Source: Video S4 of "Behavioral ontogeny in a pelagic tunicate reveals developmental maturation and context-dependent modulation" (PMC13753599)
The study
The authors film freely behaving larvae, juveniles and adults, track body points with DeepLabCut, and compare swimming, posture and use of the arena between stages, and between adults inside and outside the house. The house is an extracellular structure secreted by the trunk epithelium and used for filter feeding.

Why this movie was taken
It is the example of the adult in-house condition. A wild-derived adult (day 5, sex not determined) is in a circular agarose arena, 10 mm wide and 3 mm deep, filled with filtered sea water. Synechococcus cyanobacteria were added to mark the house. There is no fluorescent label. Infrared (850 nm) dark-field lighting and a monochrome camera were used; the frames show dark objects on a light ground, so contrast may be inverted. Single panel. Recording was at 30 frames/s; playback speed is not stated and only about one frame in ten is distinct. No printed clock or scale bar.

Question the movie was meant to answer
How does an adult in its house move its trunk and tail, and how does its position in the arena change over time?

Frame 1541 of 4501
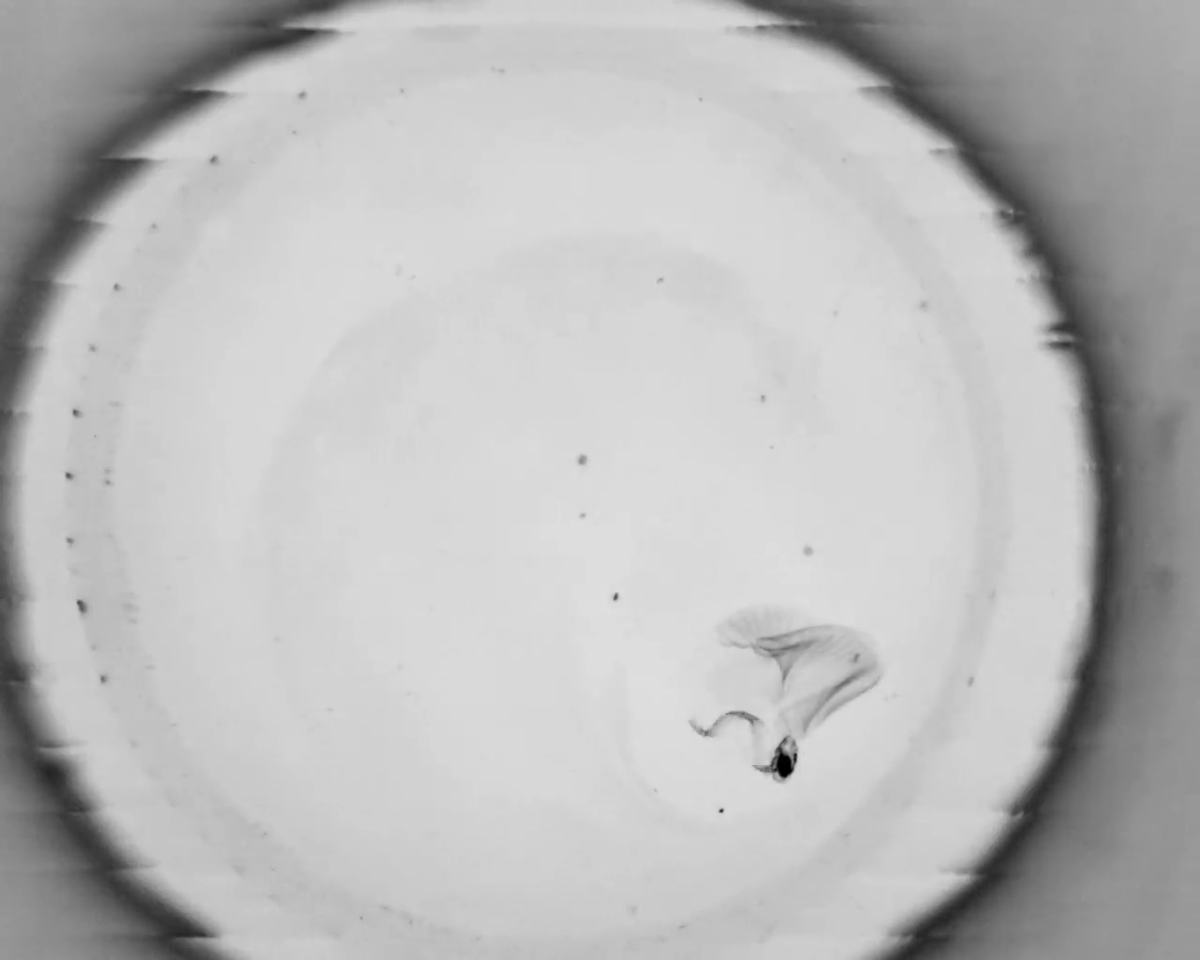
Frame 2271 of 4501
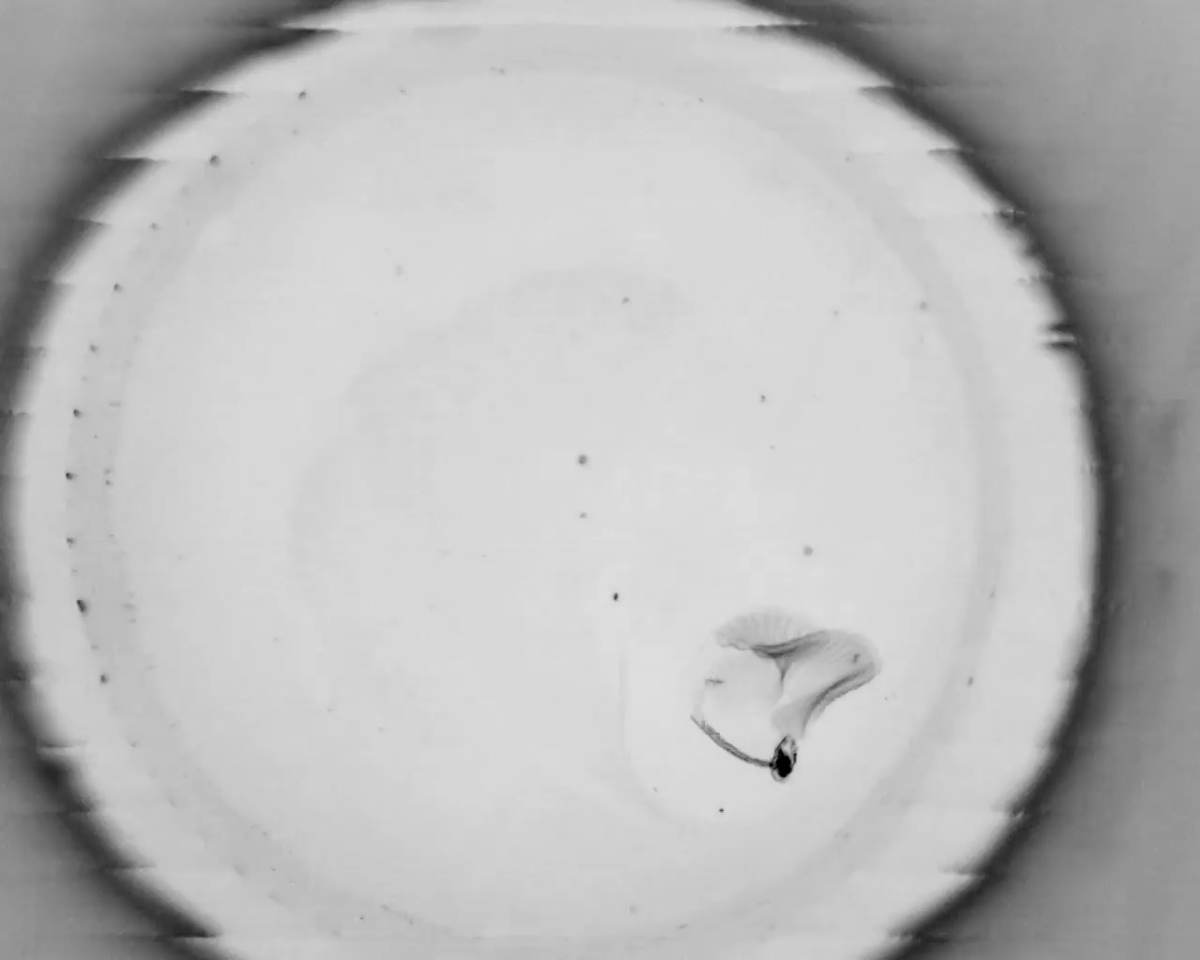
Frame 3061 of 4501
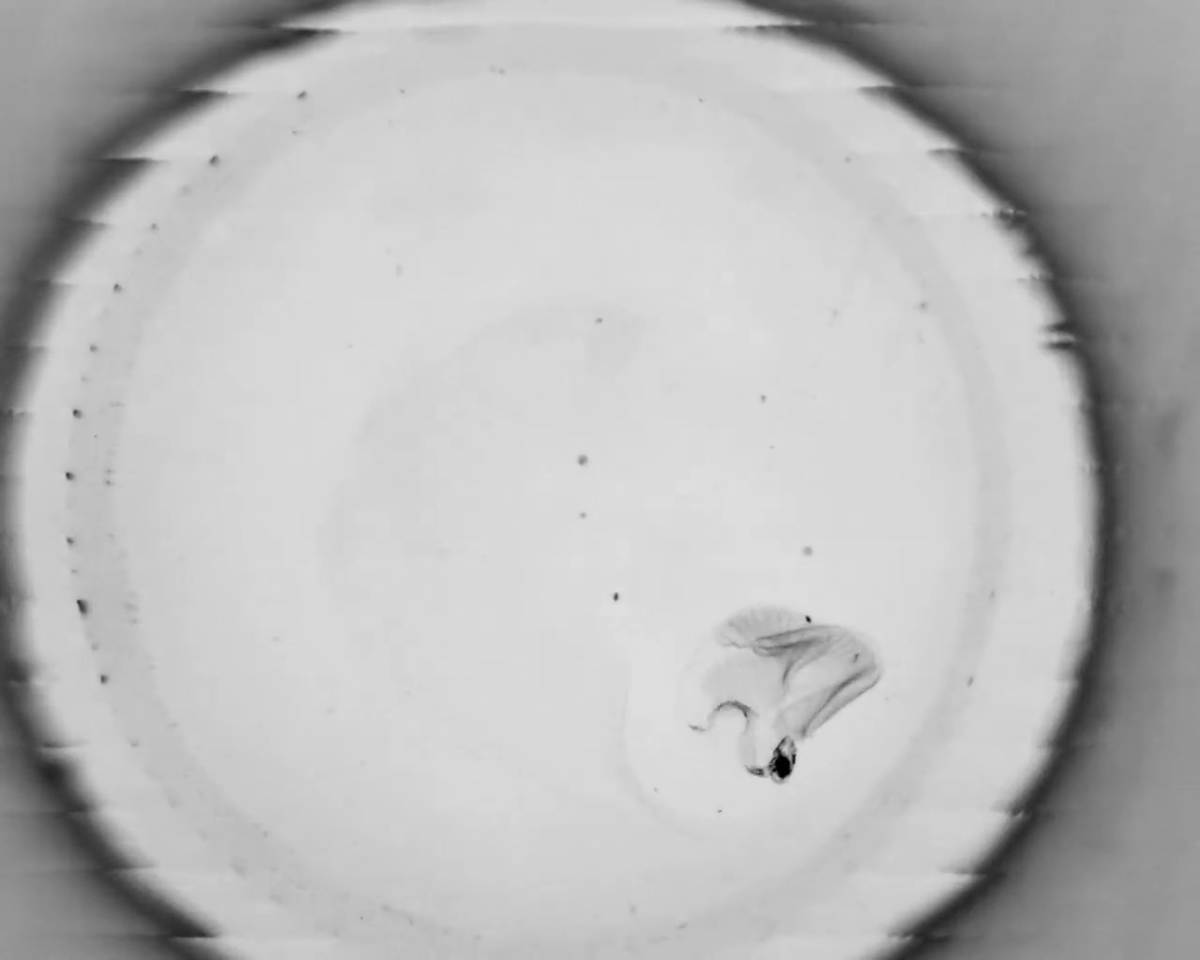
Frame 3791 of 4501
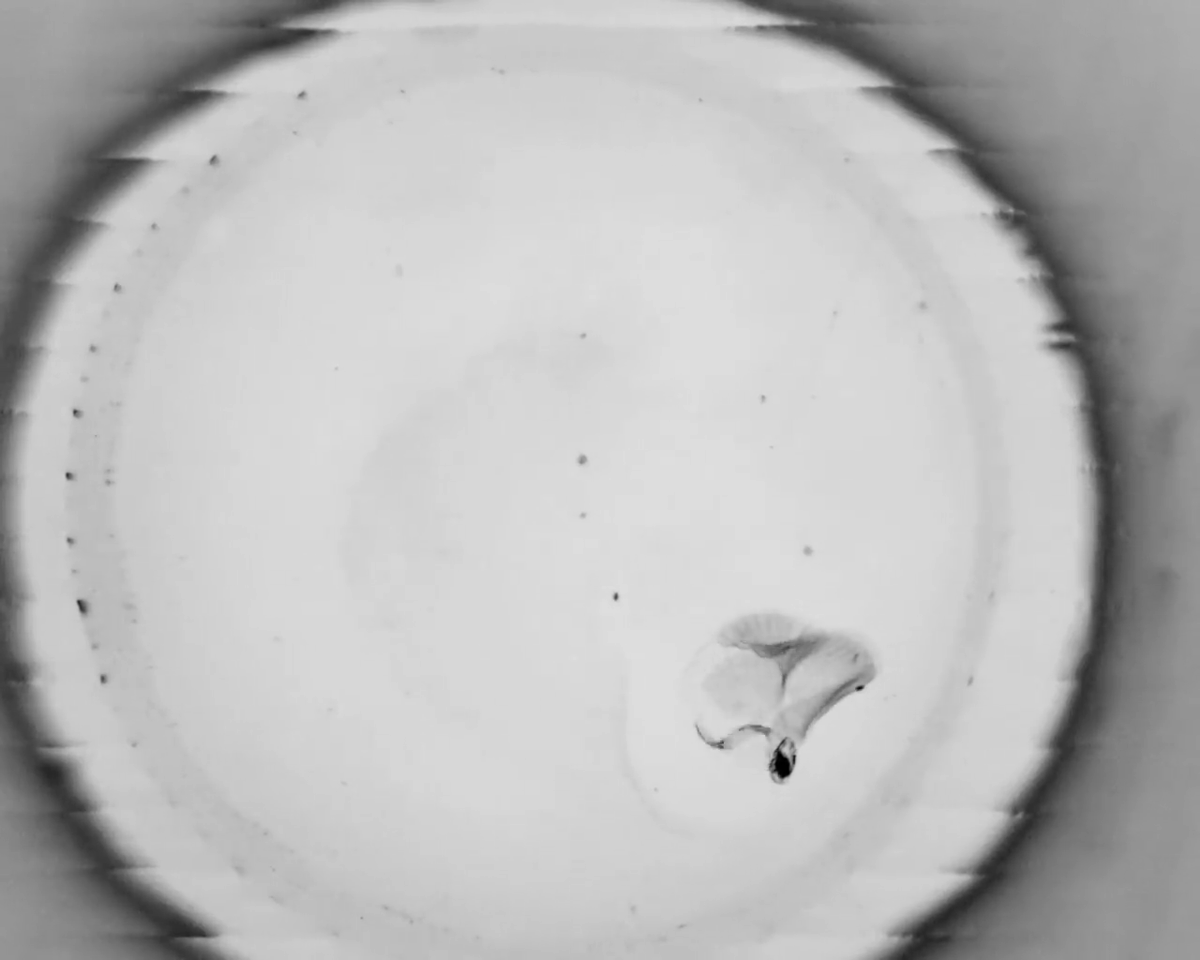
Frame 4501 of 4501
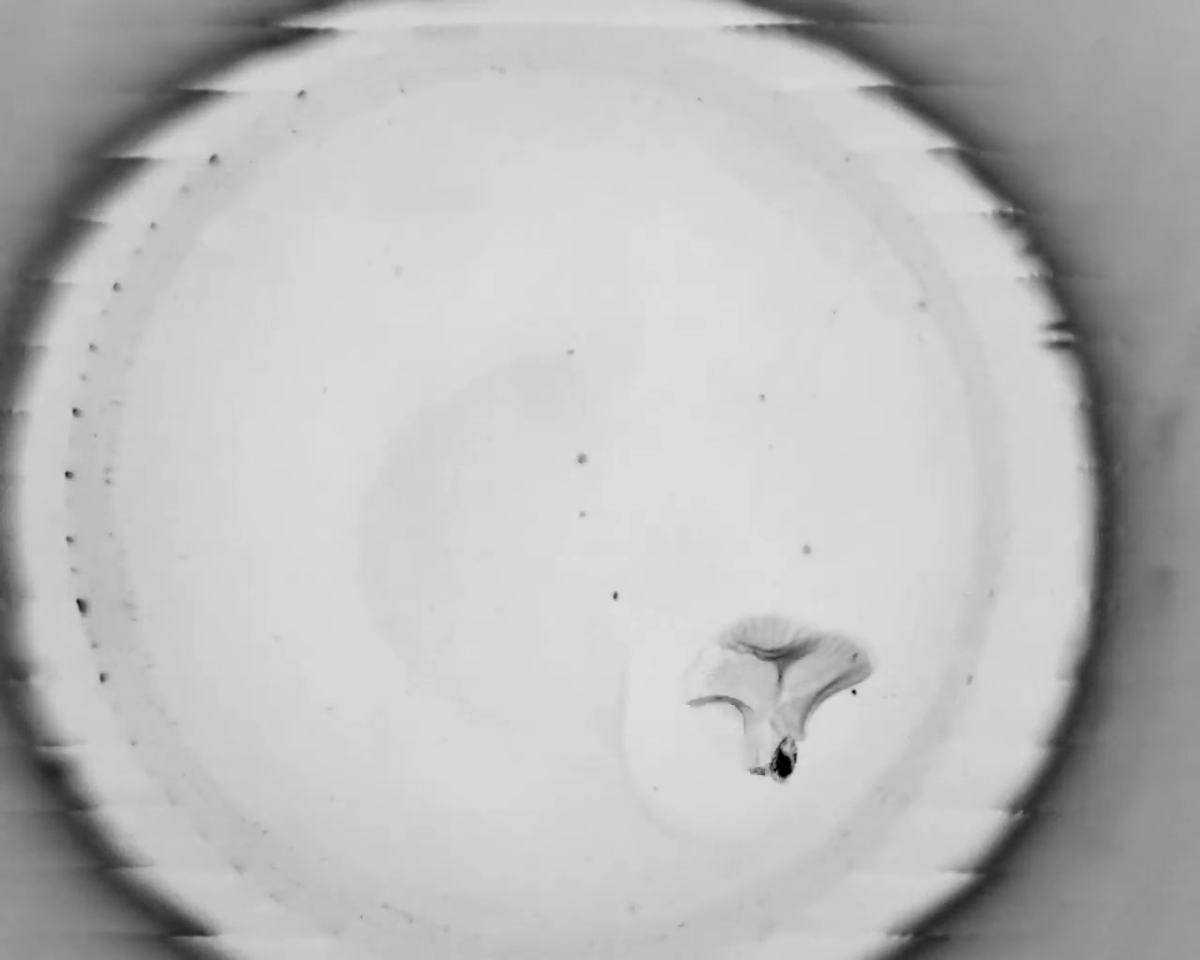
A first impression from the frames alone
The pump switches from rare stops to sustained stop-and-go cycling. Seen: the kymograph shows isolated filter collapses about 130-190 frames apart from roughly 713 to 1800, then irregular ones, then from about 2505 a near-regular train every 30-55 frames that lasts to the end. It is broken by gaps near 2830-2960 and 3670. The tail lies in one smooth curve at the collapses. Filter darkness and trunk position show no matching jump. The change is abrupt while loading is gradual. Inference: this looks like a threshold or a change of neural feeding state more than a graded response to clogging.

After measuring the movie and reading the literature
A filter-feeding tunicate shifts to frequent pumping pauses
While its feeding filter slowly darkened with food, one Oikopleura adult changed from pausing its tail pump about every five seconds to pausing about every 1.3 seconds; in a second clip the filter slackened even more often although it was much paler.

Oikopleura feeds by beating its tail inside a mucous house, driving water over a food-concentrating filter. At times the tail stops, the filter slackens, and the next beats stretch it again. That cycle is established: PMC10688231 describes periodic arrests, loss of house pressure and re-inflation that moves particles toward the mouth. The question is whether this adult abruptly changes how often it stops.

In this one animal the rate does change. The tail lies in a smooth arc at stops, and an arc score separates stops from beating. A second score, from filter shape, agrees. Thirteen of 62 events precede frame 2505, with a median interval of 144 frames, about 4.8 s. After it the median is 40 frames, about 1.3 s, with three gaps of 80-128 frames. Filter darkness rises smoothly throughout, and the trunk does not move.

Abruptness is less secure than the change itself. A step fits log-intervals better than a line (permutation p=0.012), but as an event rate it beats smooth models by only about two log units, and the switch could lie anywhere from 2185 to 2681.

The cause cannot be told from these files. Nothing neural, hydraulic or digestive was measured, and time, load and gut filling rise together. Two things count against a simple clogging threshold. Three doublets at the fast rhythm come well before the switch. And in one of three other in-house clips, mmc24, the filter slackens about every 26 frames while its contrast is less than half that of the main animal, allowing for a different view. There, one of three inspected short cycles holds the tail fully still; the other two show an extended tail still changing between samples. An automated tail score in that clip was not specific. Of the other two clips, mmc23 is sparse and mmc22 has a single arrest. None shows a lasting switch, but all are short.

The source paper does not report arrest intervals in the text searched or in Figs S4, S5, S8 and S9. Fig. S5G may contain such bouts without naming them. Its main figures could not be viewed. Older work on food concentration and filter cleaning was not opened and may already give stop rates.

I rate this a real, measured case of a known behaviour. What may be new is the sparse-to-frequent change within one house. The deciding test is native-rate stop times in the thirty in-house adults, with house age and food density varied separately.

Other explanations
1. Threshold on filter loading (0.2). For: the long train starts at about 90% of final darkness; no stops found while the filter was pale. Against: 3 doublets at lower load, 3 gaps at higher load, fast cycling in 1 clip with a pale filter. Not excluded within this animal.
2. Graded shortening with loading or time (0.2). For: smooth rate models are within about two log units of the step. Against: interval regression favours a step; early intervals show no trend (rho -0.20, p=0.52).
3. Gut filling or food supply in the drop (0.05 as sole cause; unmeasured). It also changes with time.
4. Sampling artefact (0.03). Against: tail arc and filter shape agree, and filter slackening is followed over many samples at 1-2 frame spacing in mmc22 and mmc24. For: short early stops could be undercounted.
5. Disturbance, drift or focus change at 2505 (0.02). Against: trunk position and darkness are continuous.

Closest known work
PMC10688231 (passages opened): O. dioica tail beating in the house is punctuated by periodic arrest; arrest depressurises the house and relaxes the filter, and restart re-stretches the mesh and moves particles toward the mouth (citing Conley 2018). Same: arrest, filter slackening and its use. Left as possibly new: an interval series in one house with a change from sparse to frequent stops while loading rises smoothly; not found in the passages read.
PMC3818322 (passages opened): feeding model in which house content rises and resets; no arrest dynamics in the passages read. It cites Selander & Tiselius 2003 and Tiselius 2003 on food concentration and clogging.
Those two and Conley 2018 were not opened; they may already report stop rate against food or clogging.

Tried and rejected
Duplicated frames: none at 8-frame spacing. Trunk shift or darkness jump at 2505: none. Changed-pixel counts in the main movie: too noisy because the beat is aliased. mmc23 darkness: unusable, the crop included trunk or tail. Two change points: little gain over one (-173.3 vs -174.1). Mask score for the mmc24 tail: confounded by the filter and not specific; its picture step also failed. First tail views of mmc24 cut off the tail and were replaced by a check.

